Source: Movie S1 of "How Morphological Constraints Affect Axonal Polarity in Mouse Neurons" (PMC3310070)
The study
The authors grow embryonic mouse hippocampal neurons in culture on glass printed with adhesive poly-L-lysine micropatterns on a non-adhesive background. The patterns set the shape of the cell body and the paths open to neurites, and the authors test how these constraints bear on which neurite becomes the axon.

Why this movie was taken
It follows living neurons on the pattern called DW4, to complement observations on fixed cells. DW4 has a 20 µm disk for the cell body and four 2 µm-wide lines for neurites: one straight and three curved, the curves built from half circles with a half wavelength of 20 µm. It is a single-panel phase contrast time-lapse taken with a 20x objective; there are no fluorescent markers and no drug treatment is mentioned. The adhesive pattern is not drawn on the first and last frames. The printed clock runs from 1.24 to 29.22 hr, about 5 min per frame if evenly spaced; the caption says "neurons plated for 30 hours", and whether the clock counts from plating or from the start of recording is unclear. No scale bar is given.

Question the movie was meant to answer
How do the neurites behave over time relative to the straight and curved adhesive lines?

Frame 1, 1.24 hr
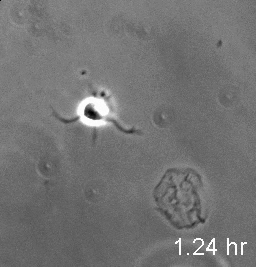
A hippocampal neuron is beginning to build its polarity here, on an adhesive pattern that dictates where it can grow. In standard cultures, such a neuron first puts out several similar minor neurites. Growth cones at their tips pull and advance by actin dynamics and adhesion, while microtubules fill and stabilise the shaft behind. The neurites extend and retract until one grows persistently and becomes the axon. On DW4, poly-L-lysine offers one straight and three curved routes, so the experiment asks whether having to bend along a narrow line handicaps a neurite in that competition.

The neuron now looks like a stage 2 cell, with no evident axon. Its soma is still thick and rounded, hence the strong phase halo. Two neurites on opposite sides already bend smoothly, as expected if they are tracking curved lines, and one ends in a broadened, forked tip that is probably an active growth cone. A shorter, fainter process runs straight from the lower side of the soma, probably on the straight line, and a faint stub may mark the fourth route. The curved neurites are therefore ahead at this point, so curvature has not prevented early outgrowth. Neurites this long suggest the clock may not start at plating, though this frame cannot settle that.

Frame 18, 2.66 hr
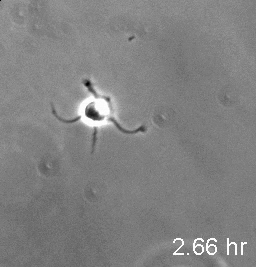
The neuron now has a neurite on all four routes, so the competition is more even than before. The faint stub noted earlier became the fourth neurite. It stayed close to the soma for about an hour with a spiky growth cone, probably filopodia testing the edge of the adhesive line. It then pushed out at a slant by 2.66 hr, with a visible shaft behind a compact tip, probably as microtubules and cytoplasm filled the base.

The straight neurite also lengthened slightly, but its growth cone moved away from the soma only until about 2.15 hr. It then dwindled, leaving a thin process with no clear cone, so filling and emptying has already begun there. The two curved neurites, which had a head start, gained little net length. Their tips repeatedly splayed and narrowed near the bends, and one broad tip pointed off the curve before its shaft settled into a smooth arc. A growth cone probably probes outward there, but only contacts on poly-L-lysine hold. Whether bending slows these neurites or they are simply pausing is unclear. None is yet a convincing axon.

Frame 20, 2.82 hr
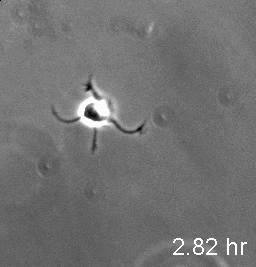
The neuron's growth cones are sampling their surroundings and choosing a direction, while the shafts behind them hardly lengthen. On the curved neurite that ends in a fork, the compact tip splayed into several spikes within about five minutes. By 2.82 hr most had shortened, and the most prominent one continued the bend of the shaft. Filopodia that leave poly-L-lysine probably fail to anchor and are pulled back by actin retrograde flow, while those on the line hold, so the line steers the neurite around the bend.

The newest neurite opened its blunt tip into spikes and sent out a thin leading process, and its shaft now arcs, which supports its being on a curved line. The straight neurite also splayed side spikes, then gathered into a denser tip without clear net advance. The remaining curved neurite barely changed. Ten minutes is long enough for actin remodelling but too short to reveal a winner, and none stands out as an axon.

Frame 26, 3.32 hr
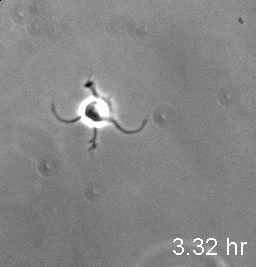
The two older curved neurites are going through cycles of exploration and consolidation, which settle their tips back onto the bends with only small net gains. The one opposite the forked neurite swapped its slender arc for a splayed, pulled-back growth cone from 2.90 to about 3.15 hr, then gathered it and recovered the arc, now reaching slightly further. The forked neurite spread and pointed its dense tip outward off the curve until 3.07 hr, then within about five minutes became a slim, upturned arc. Probably the outward contacts failed on the non-adhesive glass, while those on the line held and microtubules filled in behind. The shafts hold their curvature without straightening under tension, which supports adhesion along their length.

The newest neurite kept a compact, active growth cone but lost its thin leading process. The straight neurite's dense tip edged out by about 3 µm, then sprouted side spikes and gave that gain back, so the straight route gives no visible advantage yet, and no neurite looks like an axon.

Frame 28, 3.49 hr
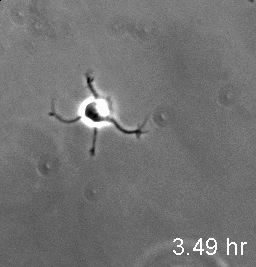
The neuron is pulling back both older curved neurites while the other two extend. Within about five minutes, each smooth arc gave way to a splayed growth cone part-way back along the bend. By 3.49 hr a dense, spiky tip sits there, pointing partly outward, and only a thin thread still reaches toward the former end. Most of the cytoplasm has probably withdrawn, leaving a retraction fibre held by the poly-L-lysine, though a long filopodium would look similar. Such a thread could guide regrowth. My suggestion that microtubules had consolidated these arcs now looks wrong, since a stabilised shaft should not empty this fast.

Meanwhile the newest neurite lengthened steadily, with its dense cone opening into a fork and a filmy front, and the straight neurite absorbed its side spikes and advanced. Opposite moves fit competition for shared material, but ten minutes cannot exclude coincidence. No axon is evident yet.

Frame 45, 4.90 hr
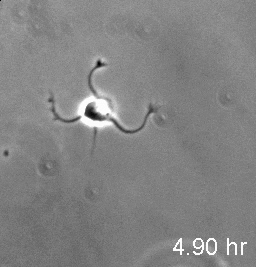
The neuron is now investing in its three curved neurites while the straight one wastes. By 3.74 hr both older neurites had refilled the bends they had vacated, along the course of the thin threads, which supports adherent retraction fibres as tracks for regrowth. The recovery was not secure: the one with the thicker shaft pulled back again around 4.23 hr, then returned by 4.40 hr and now ends in a spread growth cone, while its opposite alternated between splayed and slender tips. The newest neurite turned through its bend within about fifteen minutes, confirming a curved route, then mostly reshaped its growth cone with little further gain.

The straight neurite lost its dense tip by 3.98 hr and is now a faint thread of similar length, probably drained of cytoplasm but still attached. Curvature is clearly not a handicap at this stage. Simultaneous growth of all three curved neurites weakens the idea that the newest gained at the older ones' expense. Brief sprouts beside the soma did not persist, and no axon stands out.

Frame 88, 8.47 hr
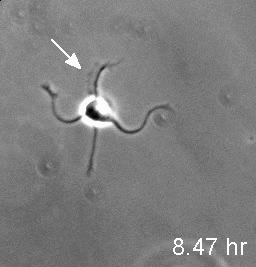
The neuron's curved neurites are now under enough tension to peel off their bends, take a shortcut, and later settle back. The newest neurite did so first: by 5.72 hr its shaft had thickened and bowed inward, and by 5.98 hr it lay on the curve again. The thick-shafted neurite peeled between 6.22 and 6.47 hr, leaving a faint trace on the vacated curve, probably membrane or fine fibres still stuck to the poly-L-lysine. It was back by 7.89 hr and now enters a second bend as the longest neurite. The newest straightened again at 7.30 hr, recovered, and has detached once more. This corrects my earlier view that adhesion keeps the shafts curved under tension. Pulling along a bend produces an inward force that a straight line avoids, so curvature may carry a mechanical cost.

While the thick neurite was swollen, with the soma drawn into its base, its opposite thinned to a thread. Growth-cone-like swellings refilled the thin neurites from the soma outward. One crossed about 14 µm of the straight neurite from 5.06 to 5.64 hr, and others followed until it exceeded its earlier reach; another ran along the opposite neurite from 8.05 hr. Actin waves look like this and widen the shaft, but usually travel at 2–3 µm/min (PMC4805541, PMC5741660), against roughly 0.3–0.6 here, so that identity is only probable. No axon is secure yet.

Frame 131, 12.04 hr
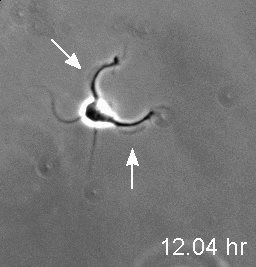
The neuron is still cycling its curved neurites between gripping the bend and peeling off it, so neither of the longer two keeps its gains. The thick-shafted neurite left its first bend by 8.88 hr, was back by 9.71 hr, ran a splayed growth cone into the second bend by 10.21 hr, and was off again by 11.45 hr. The newest neurite re-adhered by 8.71 hr, just after a side sprout reached toward the trace. It peeled off at 10.71 hr, returned by 10.95 hr, then bowed inward again at 11.70 hr and shortened; it is only now settling back. Detachment comes with a darker, thicker shaft and a pulled-back tip, while slender shafts follow the curve, so retraction tension is the likely cause rather than curvature alone. Faint traces left on the lines probably guide the returns.

The opposite curved neurite and the straight one thinned to threads, refilled, and thinned again. The refilling travels outward. On the opposite neurite a spiky swelling moved from the bend toward the tip between 10.04 and 10.29 hr, and its shaft briefly lifted at 10.12 hr. On the straight one a swelling near the soma died out at 10.6 hr, then another covered roughly 12–16 µm from 10.87 to 11.37 hr. These resemble the actin-rich waves of cultured hippocampal neurons, though slower than the 2–3 µm/min reported (PMC5741660). The thick-shafted neurite's earlier lead has not held, and no axon is established.

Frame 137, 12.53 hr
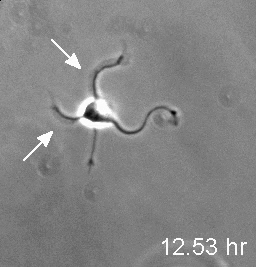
The neuron re-seats its thick-shafted curved neurite on the adhesive line and turns it into the longest process, while the other two curved neurites lose their grip. Small sprouts from the detached shaft reached the faint trace on its vacated bend at 12.12 hr, and by 12.20 hr the whole shaft lay on the curve. Fresh filopodia probably caught the poly-L-lysine and zipped the shaft down. Only then did the growth cone advance substantially, rounding the crest of the second bend by 12.53 hr as the shaft thinned.

The newest neurite re-adhered and extended a splayed growth cone until 12.45 hr, then within five minutes peeled off and shortened. Its opposite grew a fuzzy swelling at its base at 12.37–12.45 hr. By 12.53 hr its darker, shortened base had left the curve, with only a faint thread still running on beyond it. A swelling arriving just before detachment fits a wave that carries contraction with it. The newest shaft peeled while still slender, so my link between detachment and thickening is not strict. The straight neurite regained a spiky swelling part-way along, with thread still ahead of it, probably another wave. Given earlier reversals, this lead does not yet establish an axon.

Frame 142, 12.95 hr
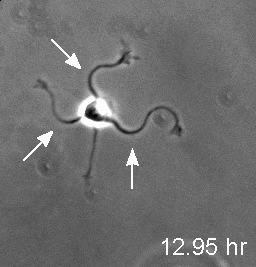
The neuron re-seats its other two curved neurites within about fifteen minutes, so all three now lie on their bends. The newest neurite stayed bowed inward until 12.70 hr. At 12.78 hr a small sprout from its shaft reached back toward the vacated line, and by 12.87 hr the shaft lay on the curve, with its growth cone splaying by 12.95 hr. This repeats what the thick-shafted neurite did, supporting filopodial capture and zippering onto poly-L-lysine. The neurite opposite the thick one regrew from its shortened base through the first bend and into the second, thinning as it advanced.

The thick-shafted neurite keeps its lead. At 12.70 hr its dense tip pointed straight off the curve, then it splayed and turned down the bend, probably because only contacts on the line held.

The straight neurite's swelling moved outward about 10 µm in 25 minutes, reached the end of the older thread by about 12.78 hr, and carried the tip slightly past it. Travel along an existing process fits a wave that merges with the tip, but 0.4 µm/min is well below the 2–3 µm/min reported for actin waves (PMC4805541), so the identification stays open. Simultaneous gains again argue against simple competition, and no axon is secure.

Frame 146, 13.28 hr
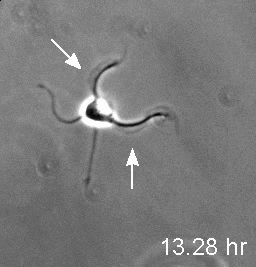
The neuron is losing its grip on two of the three bends it had just re-seated, so the thick-shafted neurite's lead has largely gone. That neurite's growth cone pulled back around the second bend by 13.11 hr. Its shaft then peeled off that bend by 13.20 hr and off the first by 13.28 hr, darkening and shortening. This tip-to-soma order suggests that losing anchorage at the growth cone lets contraction, probably actomyosin-driven, pull the shaft across each bend.

The newest neurite does not follow the same order: its first bend had already peeled at 13.20 hr while its narrowed tip still reached far out, and the tip withdrew by 13.28 hr. Faint traces remain on both vacated lines, perhaps attached fibres that could guide regrowth.

The opposite curved neurite stays slender and seated, although its growth cone shrank, so bending alone does not force detachment. The straight neurite's dense tip persisted and advanced a few micrometres into new ground, as expected if the swelling has merged with the growth cone and reactivated it. No axon is established.

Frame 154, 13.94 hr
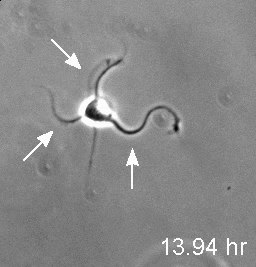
The neuron re-seats two curved neurites, but only the thick-shafted one keeps its hold. Sprouts appeared on its vacated first bend at 13.53 hr, and the shaft lay there by 13.61 hr while its growth cone remained short of the second bend's crest. That bend was re-occupied by 13.86 hr, and the growth cone then rounded its crest, making this the longest process again. The soma-to-tip order supports shaft sprouts capturing poly-L-lysine and zippering the shaft down before the tip advances.

The newest neurite rebuilt a growth cone, returned to its curve by 13.53 hr and splayed into the second bend. By 13.86 hr its tip had narrowed and its shaft was edging off the line; it then peeled and shortened, leaving a sprout on the faint trace. Anchorage was probably too weak to resist contraction.

The opposite neurite thinned distally but stayed seated. The straight neurite lost its dense tip and thinned, as its earlier swellings did after travelling outward, which suggests the material each one brings is not retained. No axon is established.

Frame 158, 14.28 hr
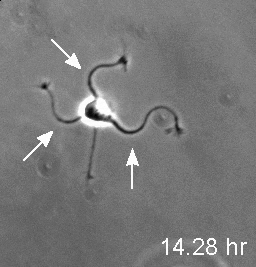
The neuron briefly loses, then recovers, its grip on the curved neurite opposite the thick one, while the newest neurite also re-seats, so all three lie on their bends again. The opposite neurite's tip pulled back as its shaft began to peel at 14.03 hr, and by 14.11 hr it was a short, straighter process beside a faint trace. This shows that its earlier hold was not secure. Its shaft was back on the line by 14.19 hr, and only then did its dense tip run into the second bend, roughly 10 µm in five minutes. So fast an advance probably reflects refilling of an attached thread more than new growth. At about 2 µm/min it also matches the speed reported for actin waves (PMC4805541), so a wave may have brought the material.

The newest neurite rebuilt its growth cone before its shaft settled onto the trace, without a persistent side sprout, so zippering by shaft sprouts may not be the only route back.

The thick-shafted neurite stays seated and longest, splaying its growth cone with little advance. The straight neurite's swelling reappeared well out along the shaft and edged outward, another round of filling there. No axon is established.

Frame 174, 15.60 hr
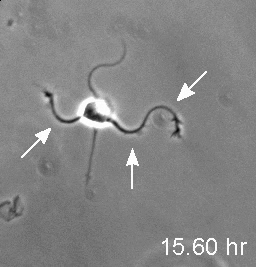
The neuron puts its thick-shafted curved neurite through another full detach-and-return cycle, ending with no net gain. Its growth cone pulled back as the second bend peeled and the first began to lift at 14.53 hr. Both bends were free by 14.61 hr, leaving a dark, thick shaft beside a faint trace. It re-seated on the first bend, then the second by 15.36 hr, with its cone splaying across the crest before turning down near its former end.

While that neurite was thick, the other three thinned to threads by 14.94 hr. As it re-extended, the opposite and straight ones refilled, supporting shared cytoplasm shifting between neurites, though the newest stayed thin. The newest also stayed seated, so an empty thread probably pulls weakly.

The opposite neurite gained spiky sprouts mid-bend at 15.19 hr, peeled off as a thickened shaft with a dense tip by 15.27 hr, then re-seated by 15.60 hr as that tip moved on outward. The straight neurite's swelling ran about 17 µm outward between 15.27 and 15.52 hr, roughly 1.2 µm/min. Such travel favours waves that bring both material and contraction. Elsewhere a passing actin wave pulls the growth cone back, and myosin II inhibition abolishes that (PMC5741660), but nothing here labels actin or myosin. No axon is established.

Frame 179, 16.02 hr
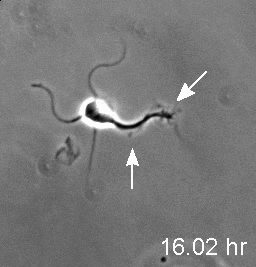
The neuron pulls its thick-shafted curved neurite off both bends again, then begins to re-seat it. By 15.69 hr the growth cone had narrowed and the second bend was peeling, although the tip still lay near its former end. By 15.77 hr the first bend was free too, and the tip had begun to withdraw, leaving a faint distal thread. The shaft therefore gave way before the tip retracted appreciably, so loss of growth-cone anchorage need not come first, as I suggested earlier; shaft tension, probably actomyosin-driven, may suffice. By 16.02 hr the growth cone is spiky again and the shaft is sagging back toward the first bend, where a small sprout lies on the trace.

The opposite neurite's dense tip ran outward into its second bend by 15.77 hr, then dwindled to a slender end. The straight neurite's swelling also faded, while the newest stayed thin and seated. Thinning elsewhere as the thick neurite and its base swell again fits shared cytoplasm. No axon is established.

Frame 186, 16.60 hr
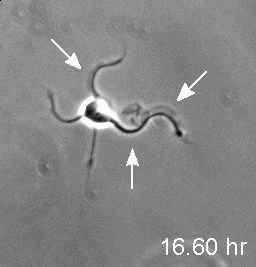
The neuron re-seats its thick-shafted neurite on both bends, then begins to lose the second, while the newest neurite refills and starts to peel. The thick shaft settled from soma to tip, and its growth cone rounded the second crest by 16.35 hr and turned outward again by 16.52 hr. Within five minutes the tip became a compact bulb and pulled back, leaving a thread ahead and a faint trace on the vacated second bend. The first bend still holds, so this detachment began distally, and shaft failure and tip withdrawal are nearly simultaneous.

In the newest neurite, spiky swellings appeared on the first bend at 16.35 hr, and a dense tip had formed in the second by 16.52 hr. Its thickened shaft then came off the first bend, supporting waves that deliver both material and contraction, and fitting the idea that an empty thread pulls weakly.

The opposite neurite, until now a thin thread reaching into its second bend, gained a fuzzy swelling on its first bend at 16.52 hr that had moved to the end of that bend by 16.60 hr. Beyond it the process is too faint to follow, so drained thread and true withdrawal look alike. It stays seated, and the straight one also regained a swelling mid-shaft. No axon is established.

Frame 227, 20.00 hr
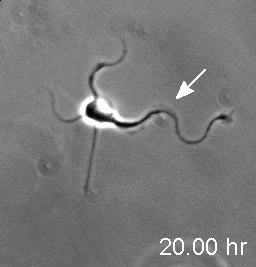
The neuron's thick-shafted neurite now breaks past its old limit and becomes the best axon candidate so far, though holding its bends remains costly. Both bends were off beside faint traces from 16.77 hr. After they re-seated by 17.35 hr, the spiky cone entered the third bend by 17.43 hr. The second bend then peeled while the tip was still out, and the cone withdrew by 17.76 hr. The cycle repeated: the bend was seated by 18.10 hr, the cone reached further into the third bend by 18.84 hr, and by 19.01 hr the second bend had peeled and the cone had pulled back. From about 19.42 hr it advanced roughly 30–40 µm, reaching a fourth bend by 20.00 hr and leaving a slender distal shaft.

The first bend now flattens inward beside a trace, the second is starting to lift, and the soma is drawn into a thickened base. Peeling here accompanies advance, so retraction is not its only context, as I had tended to assume; a pulling growth cone could also tension the shaft.

The newest neurite re-seated, and it and the straight one repeatedly filled and thinned. Swellings again moved outward, about 16 µm in half an hour along the straight one from 17.43 hr, taking its tip past its earlier end. The opposite neurite filled into its second bend by 18.84 hr, then dwindled to a thread. Given earlier reversals, persistence must still be shown.

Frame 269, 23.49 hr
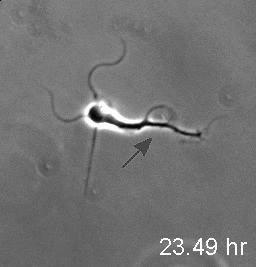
The neuron's axon candidate fails its first persistence test: the thick-shafted neurite withdraws from its fourth bend and now pulls almost straight across its second. The second bend was off by 20.09 hr while the tip still lay in the fourth, and by 20.25 hr the third had lifted too and the tip was withdrawing, leaving a thread ahead. The cone returned to near the fourth by 21.16 hr with the third bend re-seated, then retreated as that bend lifted again by 21.33 hr. That return happened while the second bend was still detached, so full re-seating is not required for advance, as my earlier notes implied.

Sprouts from the shaft had touched the vacated second bend by 22.8 hr, and a thin side process now arches along it, darker than the earlier trace. It is probably a shaft sprout using that line, or a refilled attached fibre. Unlike earlier sprouts, it has not drawn the shaft back; between 23.24 and 23.49 hr the shaft instead dropped inward to the chord. The far edge of the soma, fixed until about 22.5 hr, shifted roughly 2–3 µm toward this neurite by the same time. Shaft tension, probably actomyosin-driven, would explain both.

The other three neurites stay seated, with brief filling and no lasting gains. The thick neurite remains longest, but no axon is secure.

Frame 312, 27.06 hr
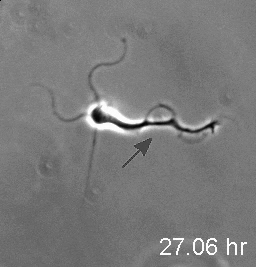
The neuron turns its side process into a loop: one strand follows the adhesive second bend while the thick-shafted neurite takes the chord. The spiky strand met the shaft at the far end by 23.58 hr. It has since lost that far leg at least twice, at 24.07 hr and around 26.7–26.9 hr, shrinking to a spiky peak beside a trace, and restored it within about fifteen minutes. Membrane fusion is unresolved; the strand may simply touch. Its forward spread fits a sprout, though refilling of an attached fibre remains possible. The chord stays nearly straight, so capturing the line does not guarantee zippering, as my earlier notes suggested; tension in this thick shaft probably outweighs the sprout's pull.

Beyond the loop, the third bend re-seated three times, from about 23.8, 25.0 and 26.2 hr, and lifted again each time, while the second stayed off. The growth cone reached its furthest point in the fourth bend by 26.73 hr. The third bend then lifted while the tip was still out, and the tip withdrew about 16 µm by 26.98 hr. Anchorage at the junctions between bends probably lets each bend detach separately.

The other neurites fill in turn by swellings that travel outward at about 0.4–0.8 µm/min. The opposite one extends a faint end into its second bend. The thick neurite remains the axon candidate, without secure gains.

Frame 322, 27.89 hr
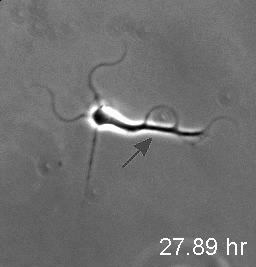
The neuron's axon candidate is shortening again as tension pulls its thick shaft nearly straight from the first bend to the tip. The kink where the second and third bends meet softened by 27.31 hr and had shifted off its corner by 27.47 hr, while the tip still lay near the fourth bend. Only then, by 27.64 hr, did the tip withdraw, roughly 10 µm in all, losing its fork and leaving a thread along the fourth bend. Junction anchorage, which I suggested isolates each bend, therefore can yield. The order favours shaft tension, probably actomyosin-driven, over loss of growth-cone grip as the trigger.

The loop strand stays on its curve and grows more rounded as its far leg is drawn out to the displaced shaft. It also pales, suggesting stretching or drained cytoplasm, but its attachment survives. The soma's far edge moved another 1–2 µm toward this neurite as the shaft straightened, so the same tension probably pulls the cell body.

A swelling entered the straight neurite at 27.48 hr and moved outward along it, and the newest lost its dense tip and thinned. No axon is secure.

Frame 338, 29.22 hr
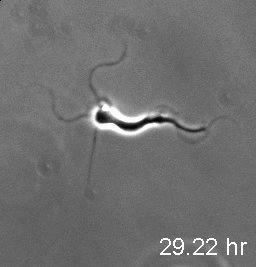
The neuron closes its loop by drawing the side strand off the second bend and into the thick shaft. The strand stayed round until 28.14 hr, but by 28.30 hr it had shortened into a dark peak with a dense spot beyond the crest, leaving a faint trace on the line. It then shrank over about 40 minutes and merged with the shaft by 28.97 hr. The strand probably contracted and zippered against the shaft; membrane fusion remains unresolved. As it shortened, the shaft rose toward the second bend and the kink before the third returned, so the strand could pull the shaft, more than my earlier notes allowed.

The soma keeps shifting into the thick neurite's base. Its far edge has now moved about 9–10 µm since about 22.5 hr, nearly half the width of its 20 µm disk, while the other neurites keep their lines. This could be passive pulling by shaft tension or migration-like translocation.

The thick neurite now follows a shallow wave inside its second and third bends. Its tip barely advances, with a thread still ahead. The newest neurite filled briefly from about 28.1 hr, then thinned; the straight one faded to a thread. The recording ends with a curved neurite longest, so curvature did not bar it from leading, but no axon is secure.

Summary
A hippocampal neuron polarises as growth cones pull, adhesion anchors shafts and the soma supplies material until one neurite grows persistently. Here poly-L-lysine lines confined that contest to one straight and three curved routes. At 1.24 hr two curved neurites led, and by 2.66 hr all four routes were occupied. The neurites then filled, thinned and refilled, often along faint traces, probably adherent membrane fibres. Much of the filling arrived as swellings travelling outward from the soma.

From 5.72 hr curved shafts repeatedly peeled inward off their bends and later re-seated, sometimes after small sprouts touched the vacated line. Shaft tension, probably from actomyosin or growth-cone pull, is the likely cause. One curved neurite thickened and reached a fourth bend by 20.00 hr and again by 26.40 hr, withdrawing each time. A side strand bridged its detached second bend by 23.58 hr, lost and regained its far leg, and merged back by 28.97 hr. From about 22.5 hr the soma itself moved toward this neurite. At 29.22 hr this neurite was thickest and longest, continuous with a stretched soma, while the others were threads. It is the best axon candidate, but its growth was never secure.

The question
The movie answers this partly. Neurites on curved lines grow around the bends but do not hold them reliably: they detach, cut inside the curve and return. The frames at 4.90 hr (seated), 13.28 hr (two neurites off their bends), 16.60 hr (one re-seated on its first bend while its second lifts) and 29.22 hr (shallow wave inside the lines) show this clearly. The straight neurite fills and thins but keeps its course to within about half a micrometre; because tension pulls along its line, any lifting would be hard to see. Curvature therefore seems to add a mechanical cost, yet a curved neurite led at the end. One cell without an axonal marker cannot show whether curvature biases axon choice.

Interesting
1. Swellings move outward along thin neurites, about 0.3–2 µm/min, and some precede both refilling and peeling (12.37–12.53, 15.19–15.36 and 16.35–16.60 hr). They resemble actin waves, which widen the shaft (PMC4805541) and pull on the growth cone in a myosin II-dependent way (PMC5741660), but most are slower than the reported 2–3 µm/min. Confidence is high for the movement and low to moderate for the identity. Image LifeAct every few seconds, with and without blebbistatin.

2. The shaft sometimes leaves its bend before the tip withdraws (15.69–15.77, 20.09–20.25, 26.73–26.98 and 27.31–27.64 hr), although other episodes start at the tip. Shaft tension may trigger retraction. Confidence is moderate for the order in those episodes and low for the cause. Sever the shaft by laser and measure recoil, or vary line width and curvature.

3. The soma is drawn into the thick neurite's base, faintly by 8.47 hr. Its far edge stayed fixed until about 22.5 hr, then moved 9–10 µm toward that neurite by 29.22 hr as the others thinned, with one step as the shaft dropped straight across its second bend (23.24–23.49 hr). This could be tension pulling the soma or migration-like translocation, and cytoplasm may be shared unequally. Confidence is high for the movement and low for the mechanism. Label nucleus, centrosome and cytoplasmic volume, then inhibit myosin II.

